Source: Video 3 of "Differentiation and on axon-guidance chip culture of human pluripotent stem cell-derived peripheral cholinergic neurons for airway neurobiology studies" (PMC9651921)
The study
The authors differentiate human H9 (WA09) pluripotent stem cells through vagal neural crest precursors, then with BDNF, in a 50-day protocol aimed at airway cholinergic neurons. They culture the cells in ordinary plates and in a two-compartment microfluidic chip, and test their identity and function.

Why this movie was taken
It is the conventional-culture (six-well plate) recording, with cell bodies in view, for comparison with the chip. Cells are loaded with Fluo-4 AM (green, brighter when intracellular calcium rises). Single panel, Zeiss LSM 780. The methods give one image every 100 ms for 3 min, with 60 mM KCl, a depolarising stimulus, added after 30 s; the file's 228 frames do not fit that rate, so its frame interval is uncertain. No clock or scale bar is visible.

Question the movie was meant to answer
Does calcium signal in these cells change when KCl is added, and if so when and in which cells?

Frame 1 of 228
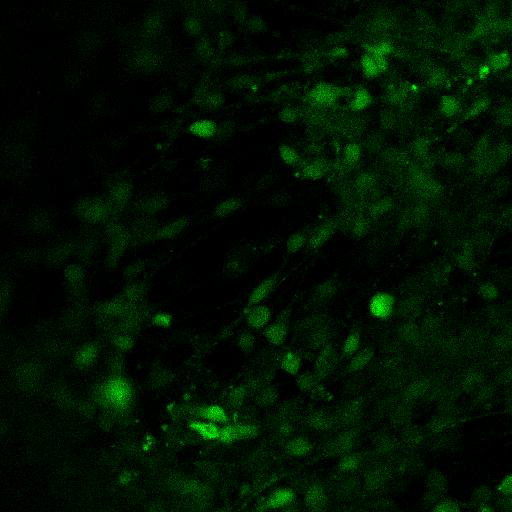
These are human stem cell-derived cells, taken through a vagal neural crest stage toward airway cholinergic neurons, and they are probably at rest, before KCl. Rounded and spindle-shaped somata, some tapering into thin processes, lie in loosely aligned strands over a dim, out-of-focus layer, so the culture is several cells deep. Fluo-4 reports calcium but not identity: neurons, residual crest progenitors and glia-like cells could all be present.

In neurons generally, pumps and exchangers hold cytosolic calcium near 100 nM, and potassium leak keeps the membrane negative. Raising external potassium to 60 mM shifts the potassium equilibrium potential toward roughly -20 mV, which should open voltage-gated calcium channels, with release from internal stores possibly adding to the rise. Cells lacking enough of these channels should respond little, or only indirectly through transmitter released by neighbours, so the test separates excitable cells from the rest.

Most somata now show dim to moderate Fluo-4 signal, while a few, including an isolated round cell and a tight cluster of elongated cells, are much brighter. Because Fluo-4 is not ratiometric, those could hold high calcium through spontaneous activity or damage, or simply contain more dye or thickness. Small bright fragments near the cluster are probably debris from dying cells. Each cell's change from this baseline will be the informative measure.

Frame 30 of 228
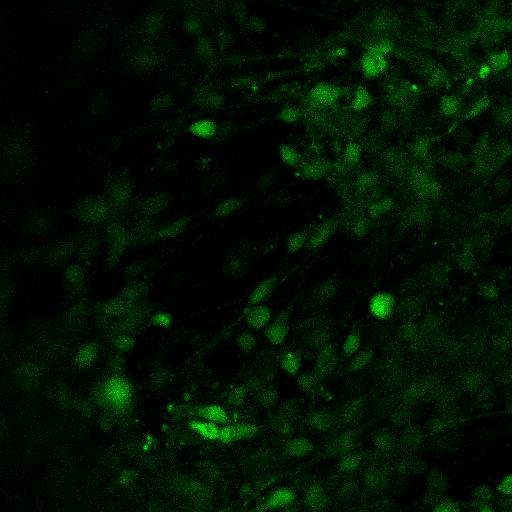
The culture as a whole is holding its calcium steady, while a few single cells raise theirs on their own. Summed Fluo-4 signal climbs by less than 1% over these 30 frames and no wave or synchronised burst passes between neighbours, so influx and leak are probably balanced by pumps and exchangers and KCl has probably not yet arrived. If the file does span the full 3 min, KCl would be due near frame 38, but that timing is a guess.

Against this quiet background, a lone teardrop-shaped soma bordering the cell-free gap brightens by about 15% from around frame 20. A soma at the lower edge of the culture brightens by about 30%, and a soma in the dense layer starts to rise a few frames later. Their surroundings stay flat, so focus is a poor explanation; spontaneous firing or release from internal stores in single cells is more likely, which hints that some cells are already active at rest.

The isolated round cell and the tight elongated cluster stay as bright as they were, which favours sustained high calcium, heavier dye loading or thickness over ongoing transients. The steady mean, with little bleaching or dye leakage, gives a good baseline against which to judge a later rise.

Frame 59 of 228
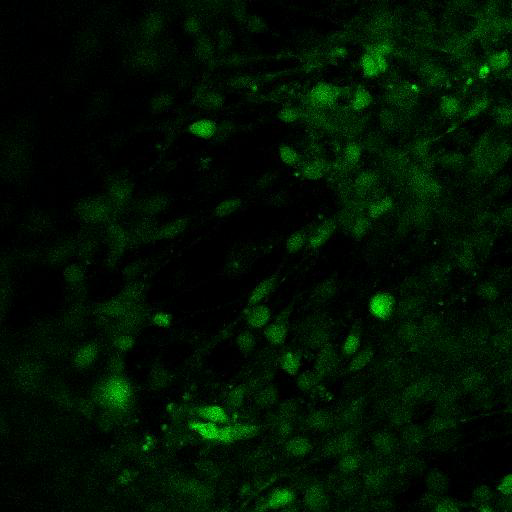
The culture as a whole is still at its resting calcium level, but scattered single cells continue to change on their own. A short rectangular soma in the dense layer gains about a third in Fluo-4 signal, most of it between frames 32 and 45. An oblong cell near the isolated round cell gains about 20% between frames 44 and 53, and another soma in the dense layer falls back after a small rise that began before frame 30. Each keeps its place while the signal around it hardly changes, so these are probably spontaneous calcium rises in individual cells, although a small movement in depth cannot be excluded for the slower ones.

No wave or shared transient crosses the strands, so this activity is not yet coordinated between neighbours. The isolated round cell and the tight elongated cluster keep their high signal, so whatever makes them bright is lasting.

The tentative KCl time near frame 38 has passed without a shared response. In excitable cells generally, 60 mM potassium opens voltage-gated calcium channels and raises calcium within seconds, in many cells at nearly the same time. Probably that frame estimate is wrong or the potassium has not yet reached these cells.

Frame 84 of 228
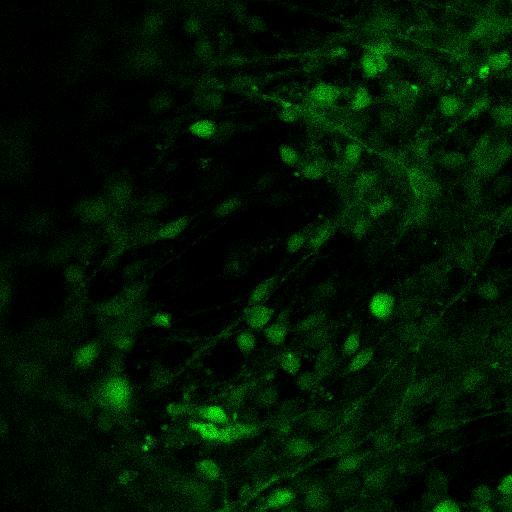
The culture has left rest: cells across the whole field raise cytosolic calcium together, most likely because KCl has reached them. The summed Fluo-4 signal is nearly flat until frames 79-80 and has then covered about half of its rise by frame 84. About 60% of the cell-sized regions are already more than 10% above baseline, and almost none has dimmed. Long thin processes over the dense layer and along the lower strands brighten strongly. So do the small round soma beside the central group, which nearly doubles, an oblong neighbour of the isolated round cell, and a previously inconspicuous soma below the elongated cluster, which almost triples.

The rise starts within a few frames in every part of the culture, with no front passing from cell to cell, so a shared bath stimulus explains it better than relayed firing. Potassium depolarisation probably opens voltage-gated calcium channels in somata and neurites alike. The tissue has not shifted and structures gain signal without others losing it, so a focus change is not the main cause.

Cells differ in strength. The upper cell of the elongated cluster gains nearly 20%, while the lower cluster cell and the isolated round cell barely change, perhaps because they are unresponsive or their dye and the detector are near saturation. The frame 38 estimate now looks too early.

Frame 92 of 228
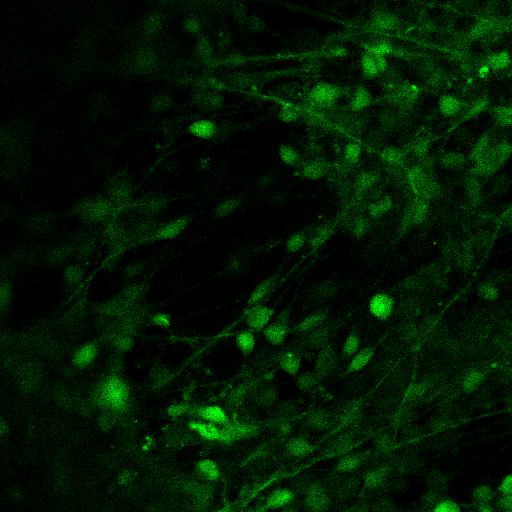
Calcium is still climbing across the culture and is nearing its top: by frame 92 the summed Fluo-4 signal has made about 90% of its rise, and about three quarters of the cell-sized regions are more than 10% above baseline. The neurites lead, having reached nearly nine tenths of their peak gain, while the somata as a group have reached about seven tenths. A branched process reaching toward the central group, barely visible before, stands out by frames 88-89. The small round soma beside that group passes three times its resting signal, the soma below the elongated cluster four times, and a soma within the dense layer more than doubles. The larger round and tapering cells of the central group rise more slowly, by about 45%.

Faster calcium rise in thin processes than in the soma is also seen in cultured rat hippocampal neurons under depolarisation (PMC9795003). A high surface-to-volume ratio probably explains it here, because the same influx per membrane area fills a thin neurite sooner. Slower cell bodies may carry fewer channels or rely partly on release from internal stores.

The upper elongated-cluster cell is now over a third brighter; the isolated round cell has gained about 10%, and the lower cluster cell almost nothing. A large blurred cell starts to move slightly, so position or focus is beginning to change locally, but very few regions dim and this does not account for the rise.

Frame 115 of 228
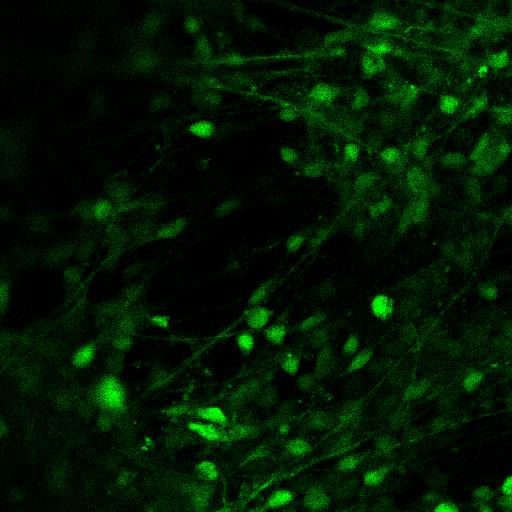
The calcium response reaches its peak and passes it: summed Fluo-4 signal tops out near frame 102, about a third above baseline, then turns gently down by frame 115. At the peak about four fifths of the cell-sized regions are more than 10% above rest. Neurites and thin spindle-shaped somata crest first, around frames 92-105. Many rounded somata still rise, so the small round soma beside the central group and the soma in the dense layer reach about four times their resting signal by frame 115, and several lower-strand somata gain 50% to more than threefold. No second surge or wave occurs.

The order fits thin compartments both filling and clearing quickly through pumps and exchangers, while bulkier somata integrate entry under sustained depolarisation. The small round soma keeps rising without changing place or outline, which makes true calcium entry the best reading there.

The tissue has also begun to deform slightly, most around the large blurred cell above the debris, which sharpens and moves. Some cells now dim while neighbours sharpen, so a slow change of depth is added to the calcium signal. Fluid addition, osmotic swelling or contraction of the cell layer could cause it; the movie does not say which.

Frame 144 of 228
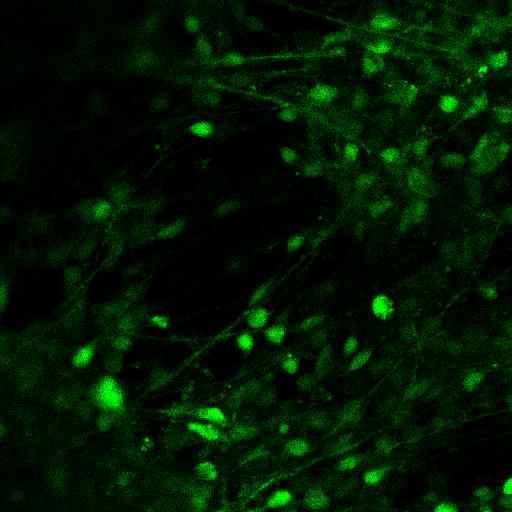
Calcium stays high but has begun a slow, partial recovery, and the cells no longer move together. Summed Fluo-4 signal falls so that about 85% of the response remains at frame 144, with neurites and thin spindle-shaped somata losing most. The long process along the lower strands and the branch reaching toward the central group grow fainter. The small round soma beside the central group is near its maximum and only starting to turn, while the larger round and tapering cells next to it continue upward to more than twice their resting signal. No new wave or shared transient passes between cells.

If KCl is still in the bath, calcium channels that inactivate slowly or incompletely probably keep admitting calcium while membrane pumps, sodium-calcium exchange and uptake into stores remove it. In cultured neurons generally, raised potassium gives just such a sustained calcium elevation, with L-, N- and P/Q-type channels and NMDA receptors contributing (PMC7711227). Bleaching is an unlikely cause of the decline, because the signal did not fall during the long baseline.

Slow deformation continues around the large blurred cell and the elongated cluster, so the late gains in some somata may partly reflect sharper focus. The isolated round cell holds at about a fifth above its resting signal, though part of it is saturated.

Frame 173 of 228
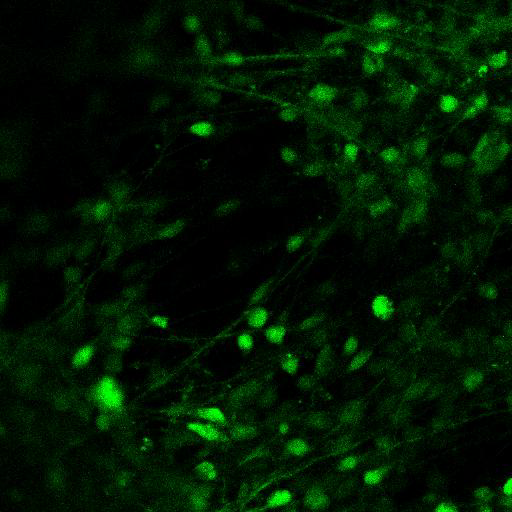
The cells are slowly lowering their calcium while staying well above rest: by frame 173 a little over three quarters of the response remains. The decline is uneven. The small round soma beside the central group loses only a few percent, a soma in the dim left-hand group and one toward the far right of the culture lose more than a tenth, and the larger round and tapering cells of the central group still edge upward. The long processes stay traceable but continue to fade gently. No shared burst or second culture-wide response appears.

Different recovery speeds in cells sharing one bath suggest different balances of residual channel entry and extrusion, although slow focus drift adds to the differences. If KCl is still present, sustained depolarisation would also keep sodium channels inactivated. In cultured cortical neurons, spiking disappears at 10 mM potassium or more while calcium stays raised (PMC7711227), so the lack of bursts says little about whether these cells can fire.

The lasting, slowly falling signal gives no sign of progressive calcium overload or of widespread dye loss through membrane rupture.

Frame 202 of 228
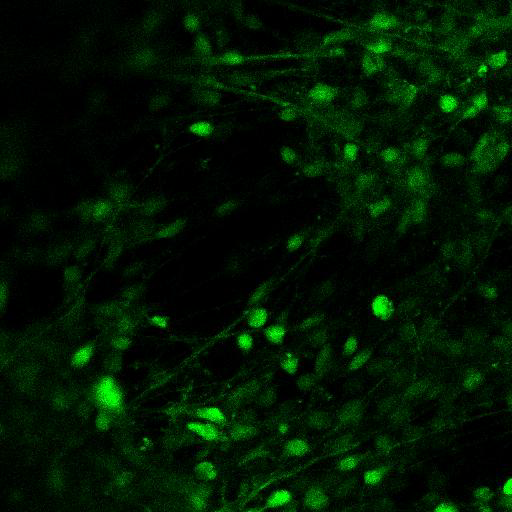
The cells continue their slow partial recovery: from frame 173 to 202 the summed Fluo-4 signal falls a little further, leaving about 73% of the response. The small round soma beside the central group drops by about 5%, and the somata in the dim left-hand group and toward the far right by more than a tenth. The larger round and tapering cells of the central group have levelled off. Neurites fade at much the same slow pace as somata, so the early difference between them has largely closed.

Against this trend, the rectangular soma in the dense layer climbs on its own, reaching about 15-20% above its earlier level near frame 195 while its surroundings stay flat. The same cell rose alone before the stimulus, so it probably has its own slow calcium rhythm or store release rather than a new response to KCl.

If potassium is still raised, continued entry through incompletely inactivated channels probably keeps most cells well above rest while extrusion slowly gains. Washout would show how fast they can recover fully.

The isolated round cell remains bright but patchy along one side. Dye trapped in organelles or a stressed, blebbing cell could explain this, so it is a poor gauge of excitability.

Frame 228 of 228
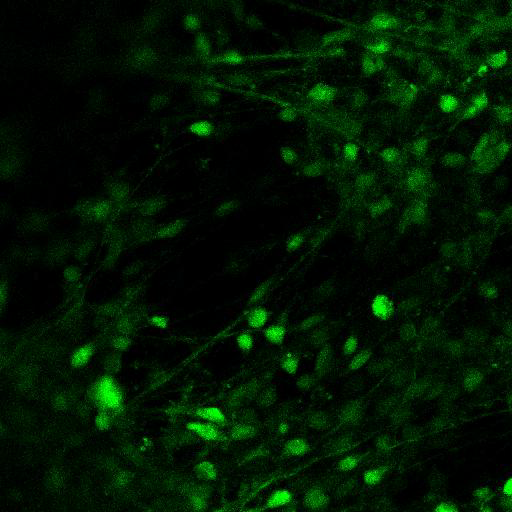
The cells end the recording part-way through recovery: about two thirds of the calcium rise remains, and one third has been cleared since the peak. From frame 202 to 228 the small round soma beside the central group and the cell in the dim left-hand group keep falling slowly, the larger central cells hold, and the long processes remain traceable. The rectangular soma in the dense layer falls back by about 15-20%, ending its separate rise while its surroundings change little. A one-frame flicker at frame 225 is a repeat of frame 188, not cell activity.

Across the whole movie, a long quiet baseline with a few single-cell rises gives way near frame 79 to one nearly simultaneous, culture-wide calcium increase that peaks near frame 102 and then declines slowly. That is how excitable cells respond to sustained potassium depolarisation: rapid entry through voltage-gated channels, then a balance between residual entry and extrusion. Size varies widely, from almost nothing to more than fourfold, so maturity, channel number or cell type probably differs between neighbours.

Slow deformation and focus drift affect individual cells after the rise but do not explain it. This movie does not mark the KCl addition and cannot show that the responding cells are cholinergic neurons.

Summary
Neurons keep resting calcium low with pumps, exchangers and a negative membrane potential. In other neurons, raised KCl depolarises the membrane and opens voltage-gated calcium channels, and Fluo-4 reports the rise. Here the culture held a stable baseline until about frame 79, broken only by small, separate rises in a few single somata. Then calcium rose almost simultaneously across the whole culture, reached half its gain by about frame 84 and peaked near frame 102, with total signal about a third above baseline. About four fifths of cell-sized regions gained more than 10%, and several somata rose fourfold. Neurites filled faster than most somata. Afterwards calcium fell slowly and unevenly, with about two thirds of the rise left at the end, as expected if channels inactivate slowly or incompletely while extrusion works against them. At the onset the tissue did not move and almost nothing dimmed, so focus does not explain the rise; slow deformation and focus drift affected individual cells later. Two other recordings from the paper also show one large rise, starting at a similar fraction of the file. Frame intervals are uncertain: if the onset marks the stated 30 s addition, frames are about 0.4 s apart; if the file spans 3 min, onset falls near 62 s.

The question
This movie answers it largely, though not completely. Calcium signal clearly changes: frames 1 and 59 are nearly the same overall, the rise begins at frames 79-80, and frame 102 shows the peak. It occurs in most cells and in the neurites. The strongest responders include the small round soma beside the central group, the soma below the elongated cluster, a soma in the dense layer and several lower-strand somata; the larger cells of the central group more than double, but slowly. The isolated round cell gains only about 20% and the lower cell of the elongated cluster almost nothing, but both are partly saturated. A shared onset without a travelling front is what bath KCl should produce, so KCl is the most likely cause. The movie does not mark its arrival, and there is no control without KCl. Fluo-4 also cannot show which cells are cholinergic. The same recording is filed under two video numbers, so its assignment to the six-well culture is not fully secure.

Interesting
First, neurites and somata start together near frames 79-82, but by frame 92 neurites have reached nearly nine tenths of their peak gain and somata about seven tenths. Depolarised rat hippocampal neurons likewise show faster calcium signals in dendrites (PMC9795003). A high surface-to-volume ratio is a likely reason. Confidence is moderate; faster z-stacks with a calcium-insensitive co-label, plus channel blockers, would test it.

Second, neighbours respond with different shapes: the small round soma rises fast to fourfold and declines after about frame 123, while the larger round and tapering cells beside it climb until about frames 170-200. This could reflect mixed maturity, neurons beside crest progenitors or glia-like cells, different calcium clearance, or some refocusing of the slow cells. Confidence is high for the difference, low for its cause. Ratiometric imaging followed by staining the same cells for neuronal, cholinergic, crest and glial markers would test it.

Third, a few cells are active on their own. The teardrop-shaped soma by the gap rises near frame 20, and the rectangular soma in the dense layer rises from about frame 32 and again up to about frame 195, each while its surroundings stay flat. Spontaneous firing or store release could explain this; small movements in depth are an alternative for the slow rises. Confidence is moderate; longer baselines with tetrodotoxin or store blockers would distinguish these.

